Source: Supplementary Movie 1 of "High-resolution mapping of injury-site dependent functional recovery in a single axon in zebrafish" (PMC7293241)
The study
The authors injure the axon of the giant Mauthner neuron, which drives fast escape responses, at chosen distances from its cell body. They follow the axon by two-photon microscopy over days and, in other experiments, test escape behaviour.

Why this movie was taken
It follows a cut about 500 µm from the cell body continuously in one living larva. The larva (5 days old when injured in this study) is from the transparent line Ca-Tol-056, in which GFP (green) labels the Mauthner cells and a limited number of other neurons. It is embedded in agarose and cut with a two-photon laser. Single panel: the Mauthner cell bodies are near the top, with axons running down towards the tail. The opening shows the intact axons with a countdown; a red asterisk marks the future injury site, beside the left axon in the first frame. After the cut, a stack of 150 images was taken every 10 min for about 66 h. The clock shows hours:minutes post injury (hpi). Scale bar 100 µm.

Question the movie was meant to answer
What happens to a Mauthner axon on each side of a laser cut, and when?

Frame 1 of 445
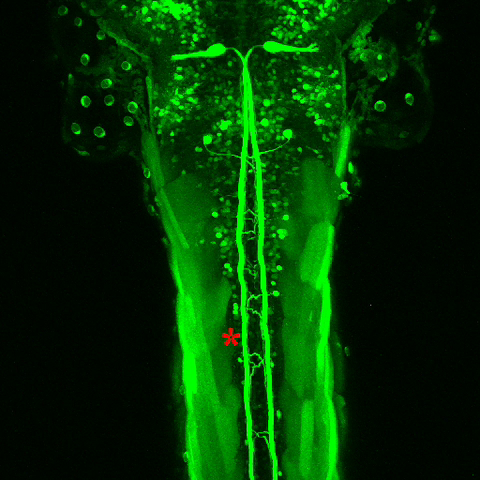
The paired Mauthner neurons are intact, and the axon beside the asterisk is about to be cut. Each soma sits in the hindbrain with a stout lateral dendrite reaching outward, the main site of auditory input in other work. Each sends a single giant axon to the midline, where the two meet; they are known to cross there, so the marked axon should belong to the soma on the opposite side. Both axons then run down the spinal cord as thick, unbroken cables. Normally one spike travels down the axon and excites motor neurons and interneurons on that side, bending the body away from a threat.

Fine labelled processes cross the space between the axons. Several join bright round cell bodies flanking the cord, so they are probably neurites of commissural interneurons, although short Mauthner collaterals among them cannot be excluded. Dimmer neurons and trunk muscle fibres are also labelled. GFP apparently fills the cytoplasm, so it reports whether an axon is continuous, but not myelin or firing.

A cut will separate a proximal stump, still supplied by the soma, from a distal segment deprived of that supply. The experiment asks whether and when the distal part degenerates, and whether the stump retracts, dies back or regrows. For now neither axon shows swelling, beading or gaps. Nothing here shows whether the partner will be spared and so serve as a control.

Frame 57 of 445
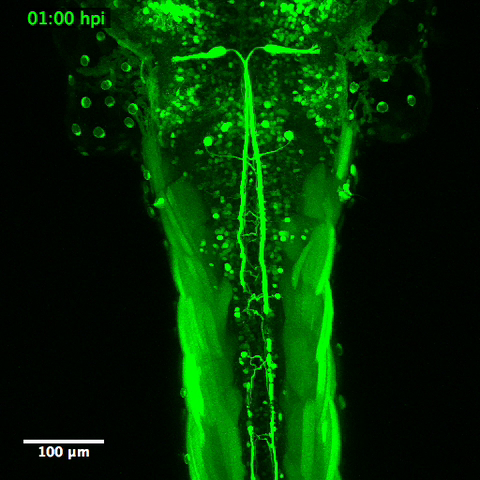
Both Mauthner axons have been cut at the same level, so the partner is not an uncut control, and the ends at each cut are breaking down. At 0:00 each axon has a gap of only about 10–15 µm beside the asterisk's position. By 0:10 roughly 110 µm of the marked axon beyond its cut has already vanished or broken into beads; the partner's nearest distal stretch thins and beads more gradually. On the soma side the marked stump turns knobbly and by 1 hpi ends some 50–60 µm headward of the cut, its partner's about 30 µm headward. Slender continuous segments remain farther tailward.

This speed fits acute axonal degeneration, in which other injured axons take up calcium and activate calpain within minutes (PMC5109185); zebrafish lateral-line axons also die back on both sides of a cut within an hour (PMC3780720). Wallerian degeneration of the remaining distal segments would be a separate, later phase.

Fine commissural processes that join labelled round cell bodies still cross near the lesion, arguing against simple bleaching or wholesale tissue destruction. Both somata and lateral dendrites look intact, so the damage remains confined to the axons.

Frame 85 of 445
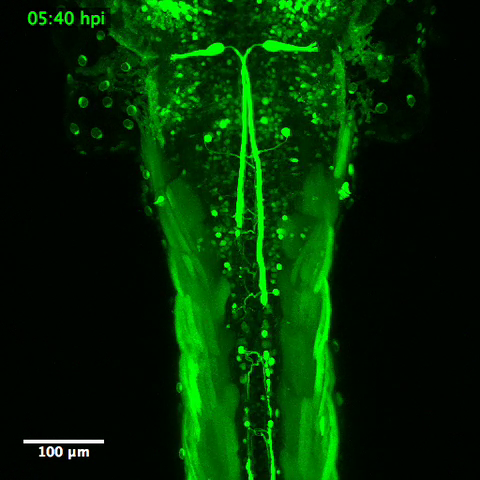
The two proximal stumps now follow different courses: the marked axon keeps dying back while its partner stabilises. The marked stump loses roughly 75 µm, most of it by about 3:20 hpi at some 25 µm/h, then slows sharply. The length it loses is the stretch that already looked knobbly at 1 hpi, and the remaining axon is smooth. Cytoskeletal damage had therefore probably spread headward before the end disappeared, and die-back stalls where the axon is healthier. The partner stump barely retreats and ends in a small bulb, probably a resealed tip where transported material accumulates. Why they differ is unclear; unequal injury or resealing speed could explain it.

Beyond the cuts, the nearest distal stretches become isolated beads. The marked side's tailward segment also loses about 40 µm from its cut-facing end, mostly between 2 and 4 hpi, and then holds. Acute degeneration thus eats into both sides of this axon and stops on both at about the same time. The rest of the tailward segments stays thick and continuous, so Wallerian fragmentation has not visibly begun.

A slender process crossing the lesion beside the partner disappears between 3:40 and 4:00 hpi. It runs back to the crossing neurite of a labelled neuron whose soma survives, so it is probably an injured interneuron branch and not a bridge within the Mauthner axon. Both Mauthner somata look intact, and neither stump shows regrowth.

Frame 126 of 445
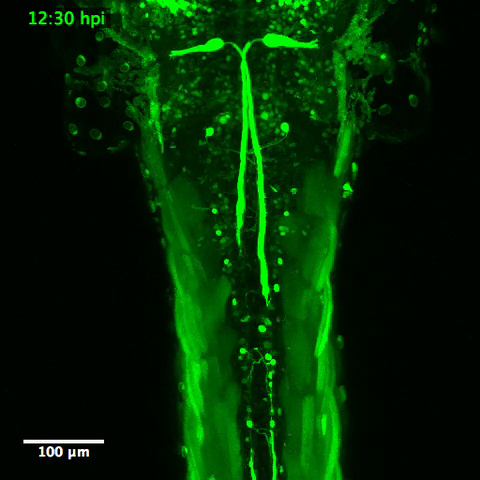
Both proximal stumps switch from dying back to outgrowth, so their ends have probably resealed and begun rebuilding a growing cytoskeleton. Judged against its soma, the marked stump gains roughly 30 µm as a tapered, thin-ended process, mostly between about 6 and 10 hpi. That makes the axon that retreated most the first to extend. Its partner advances only a few micrometres, but its bulb sharpens to a point by about 9 hpi, then puts out fine processes by 11:20, resembling growth-cone sprouts. Rejoining of the stump with small remnants just ahead of the tip could add to the marked axon's gain, but would not explain the partner's sprouts.

Beyond the cuts, beads persist, and the tailward segments keep their length and continuity. This fits the lag that precedes Wallerian fragmentation in other axons.

The crossing neurite of the labelled interneuron beside the partner's stump loses its far branches and fades between 10:10 and 12:30 hpi, while its soma stays bright. Delayed degeneration of a neurite injured near the lesion is possible, but other faint neurites dim too, so a focus or brightness change may contribute.

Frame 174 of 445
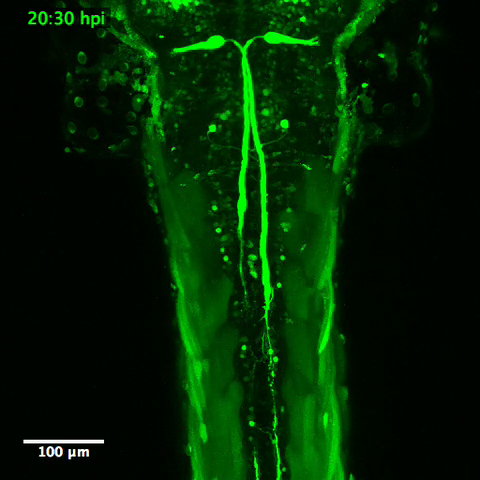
Both proximal stumps are now regenerating clearly, in different styles. The marked axon extends a single thin process fairly steadily toward the lesion, adding about 60 µm over 8 h. Its old thick cable still ends headward of this process at a swelling, so the new growth is much thinner than the parent axon.

The partner barely advances until about 15–16 hpi, when its sprouts spread sideways. It then sends out several fine branches at some 14 µm/h, which pass the level of the cut by about 18:40 hpi and have covered roughly 60 µm by 19:50. Such branching suggests growth cones exploring the lesion, with actin probing and microtubules consolidating successful paths. By 20:30 hpi they overlap the old beaded remnants, but whether they fuse with them, follow them or merely pass them is unresolved.

Bright rounded bodies leave the line of old remnants and travel headward through the lesion, probably phagocytes carrying GFP debris, although nothing marks their identity. The beads shrink, consistent with clearance, while continuous distal segments persist tailward without wholesale fragmentation.

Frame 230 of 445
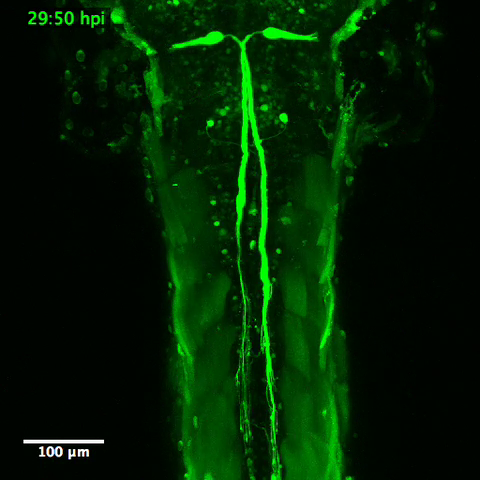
Both Mauthner axons now regrow down the cord at about 20 µm/h while the tailward distal segments finally fragment. The marked axon speeds up from some 7–8 µm/h and crosses the injury level near 22 hpi; from about 23:40 it splits into several nearly parallel processes. One of its side branches turns toward the partner from about 24 hpi and breaks into dots by 28 hpi, probably a misrouted sprout. The partner's splayed tips, already past the cut, reach its tailward segment near 26 hpi and the edge of the field about 29 hpi.

The marked side's segment, continuous until about 21:30, breaks into large pieces between 21:50 and 22:30 and then fades. The partner's stays whole until 26:30 and beads by 27:10, about four and a half hours later. After so long a lag, such sudden loss fits Wallerian degeneration. The marked segment breaks while the regrowing tip is still some 150 µm away, so contact is not required; the partner's breaks soon after tips reach it, which may be coincidence.

Behind its front the partner's thin extension becomes a stout, smooth cable over more than 100 µm, probably as microtubules and transported membrane consolidate one branch. The marked axon has no such winner yet. The moving front of new tips argues for regrowth over rejoining with the old axon, although local fusion cannot be excluded.

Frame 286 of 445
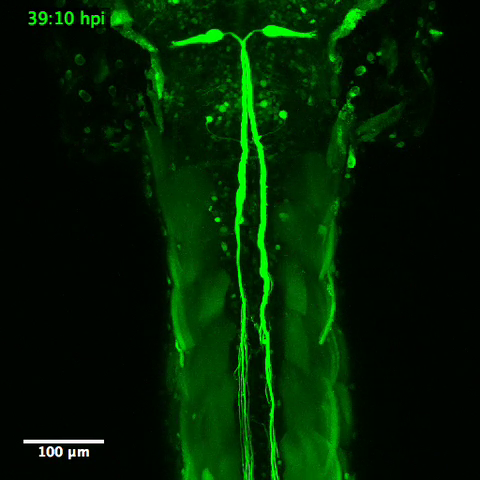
Regeneration now shifts from advance to consolidation. The marked axon's leading processes leave the field by about 33 hpi, so both axons have regrown past the visible cord and their growth rates can no longer be judged here. Behind the fronts, the marked axon's single thin shaft thickens, and the step down from its old stump becomes less abrupt. Microtubules, neurofilaments and membrane delivered from the soma are probably enlarging it; GFP cannot distinguish these or show remyelination.

Beyond that shaft, several nearly parallel branches brighten and persist without a single winner. The partner keeps one dominant cable, with short side processes, a few parallel strands far tailward, and a hooked tangle near the lesion, perhaps misrouted sprouts that failed to win.

The rounded bodies near the midline shift and become sparse, consistent with waning debris clearance. Both somata and lateral dendrites look intact. Anatomical regrowth is clear, but reconnection to motor circuits is not tested here.

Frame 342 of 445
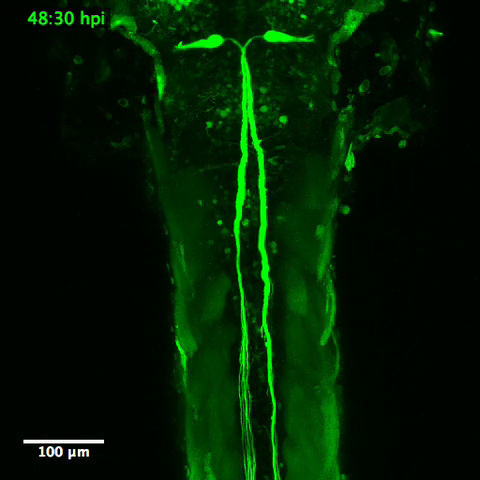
Both regenerated axons are now being refined rather than rebuilt, and the partner prunes most visibly. Its hooked tangle near the lesion shrinks to a short spur, and the granular strand reaching from it toward the marked axon breaks up and is largely gone by about 45 hpi. Its fine side processes further tailward also become sparse, leaving one smooth cable. This supports my guess that the tangle was failed sprouts. Cytoskeletal support and transport probably favour the main path, while side branches retract or fragment.

The marked axon still does not choose a single winner. Its shaft stops thickening measurably, so the growth in calibre seen earlier has levelled off, and several parallel branches persist beyond it after more than 9 h. They may share the soma's supply, which could explain why none becomes as stout as the partner's cable.

Neither axon shows renewed die-back, and both somata remain intact. Stable anatomy does not establish synapses, myelin or restored escape function.

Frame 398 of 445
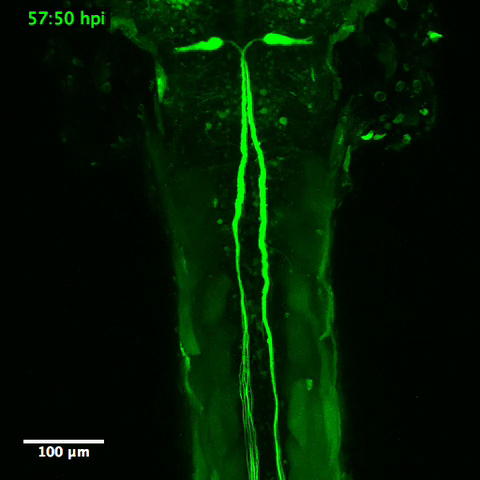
Both regenerated Mauthner axons are now in a maintenance phase: over more than 9 h neither dies back, and their main paths stay continuous. Remodelling is limited to details. The partner's spur near the lesion shrinks further to a faint remnant, and the cable beyond it is smooth, so pruning there is almost complete.

The marked axon's shaft remains thinner than its old stump. Its parallel branches draw slightly closer where they leave the shaft, but still separate at about the same level and keep the same spread, some 12–15 µm, tailward. This favours tighter packing at the base over loss of branches, though the change is small. Having lasted about a day, these branches are probably stabilised by their own microtubules, though nothing here shows whether they have found synaptic partners.

Rounded bodies between the axons become dimmer and fewer, consistent with debris clearance ending. A few bright bodies still gather just outside the marked axon's old stump from about 53 hpi, perhaps patrolling phagocytes. Brighter cells accumulate well to the side of the body from about 50 hpi, too far from the axons to suggest a role in repair.

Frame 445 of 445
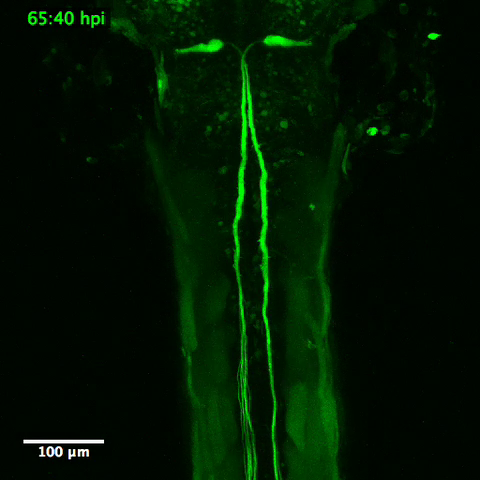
Both regenerated Mauthner axons hold their courses for nearly eight more hours, so the maintenance phase continues to the end of the movie. The partner's spur near the lesion is reduced to a small bump that stays on the cable until at least 65:00 hpi, so pruning has all but stopped. The marked axon's parallel branches persist with an unchanged spread over most of their length, so none is visibly winning or being lost. The jagged side twigs in the last frame are absent ten minutes earlier and reflect a twitch during the scan, so they are not evidence of new collaterals. The axons look slightly thinner as the whole field dims, so atrophy cannot be inferred.

A small bright cell lingers beside the partner axon from about 60:30 hpi, then sets off near 64:50 and migrates some 40 µm outward by the last frame. Its pause and departure fit a patrolling phagocyte, although nothing marks its identity.

Overall, the stumps died back for hours and regrew past the lesion within about a day, while near distal stretches collapsed almost at once and tailward segments fragmented about a day after injury. Whether circuits reconnected remains untested here.

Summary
Mauthner somata supply two giant axons whose spikes normally trigger escape. Both axons were cut at the same level, so neither served as an uncut control. Gaps of 10–15 µm at 0:00 widened as acute degeneration consumed both sides; the marked axon's nearest distal stretch collapsed within ten minutes. The marked stump died back, mostly by about 3:20 hpi, while its partner's barely retreated and formed a bulb. Tailward segments stayed continuous for about 22 h (marked) and 26 h (partner), then fragmented abruptly.

From about 6–10 hpi the marked stump extended a thin process. Its partner sprouted near 11 hpi, advanced from 15–16 hpi and passed the cut by about 18:40. The marked axon crossed near 22 hpi. Both then grew at about 20 µm/h, leaving the field by about 29 (partner) and 33 hpi (marked). New growth thickened, probably through cytoskeleton and membrane delivery, and the partner pruned side processes into one cable. The marked axon kept several parallel branches. Both paths persisted to 65:40 hpi with intact somata. GFP shows anatomy, not synapses, myelin or firing.

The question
The movie answers this clearly for both sides within the field. On the soma side, stumps die back within hours (frame 85, 5:40), begin regrowing by about 6–15 hpi (frames 126 and 174), are past the lesion by 29:50 (frame 230) and remain stable to the end (frames 342 and 445). On the far side there are two phases. Stretches near the cut bead within the first hour (frame 57), and the marked side's tailward segment shortens by about 40 µm by 5 hpi (frame 85). The tailward segments then persist through 20:30 (frame 174) and fragment in the interval before frame 230: the marked side's at 21:50–22:30, the partner's at 26:40–27:10. The far distal axon lies outside the field.

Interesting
1. The axons regenerate with different architecture: one cable versus parallel branches at 65:40. Deeper die-back or local lesion cues might weaken competition between branches. The difference is clear, its cause unknown. Test: vary lesion size, repeat in many larvae, and image microtubules and mitochondria.

2. Regrowth does not seem to wait for the tailward segment to degenerate. The partner advances from 15–16 hpi while its segment is whole, and the marked axon speeds up while its tip is still some 150 µm from its own breaking segment. Maturation of the growth machinery may set the pace instead. Confidence is moderate, from one animal. Test: delay degeneration in the distal axon with Wld^S, or deplete macrophages and microglia, and measure growth.

3. Two axons cut together at the same level lose their distal segments about four and a half hours apart. The marked side, which suffered more acute damage, goes first; the partner's goes soon after regrowing tips reach it. Deeper early injury could shorten the lag, or contact could hasten breakdown on the partner's side. Confidence is low. Test: cut at different severities, block outgrowth on one side, and image calcium in the distal axon.

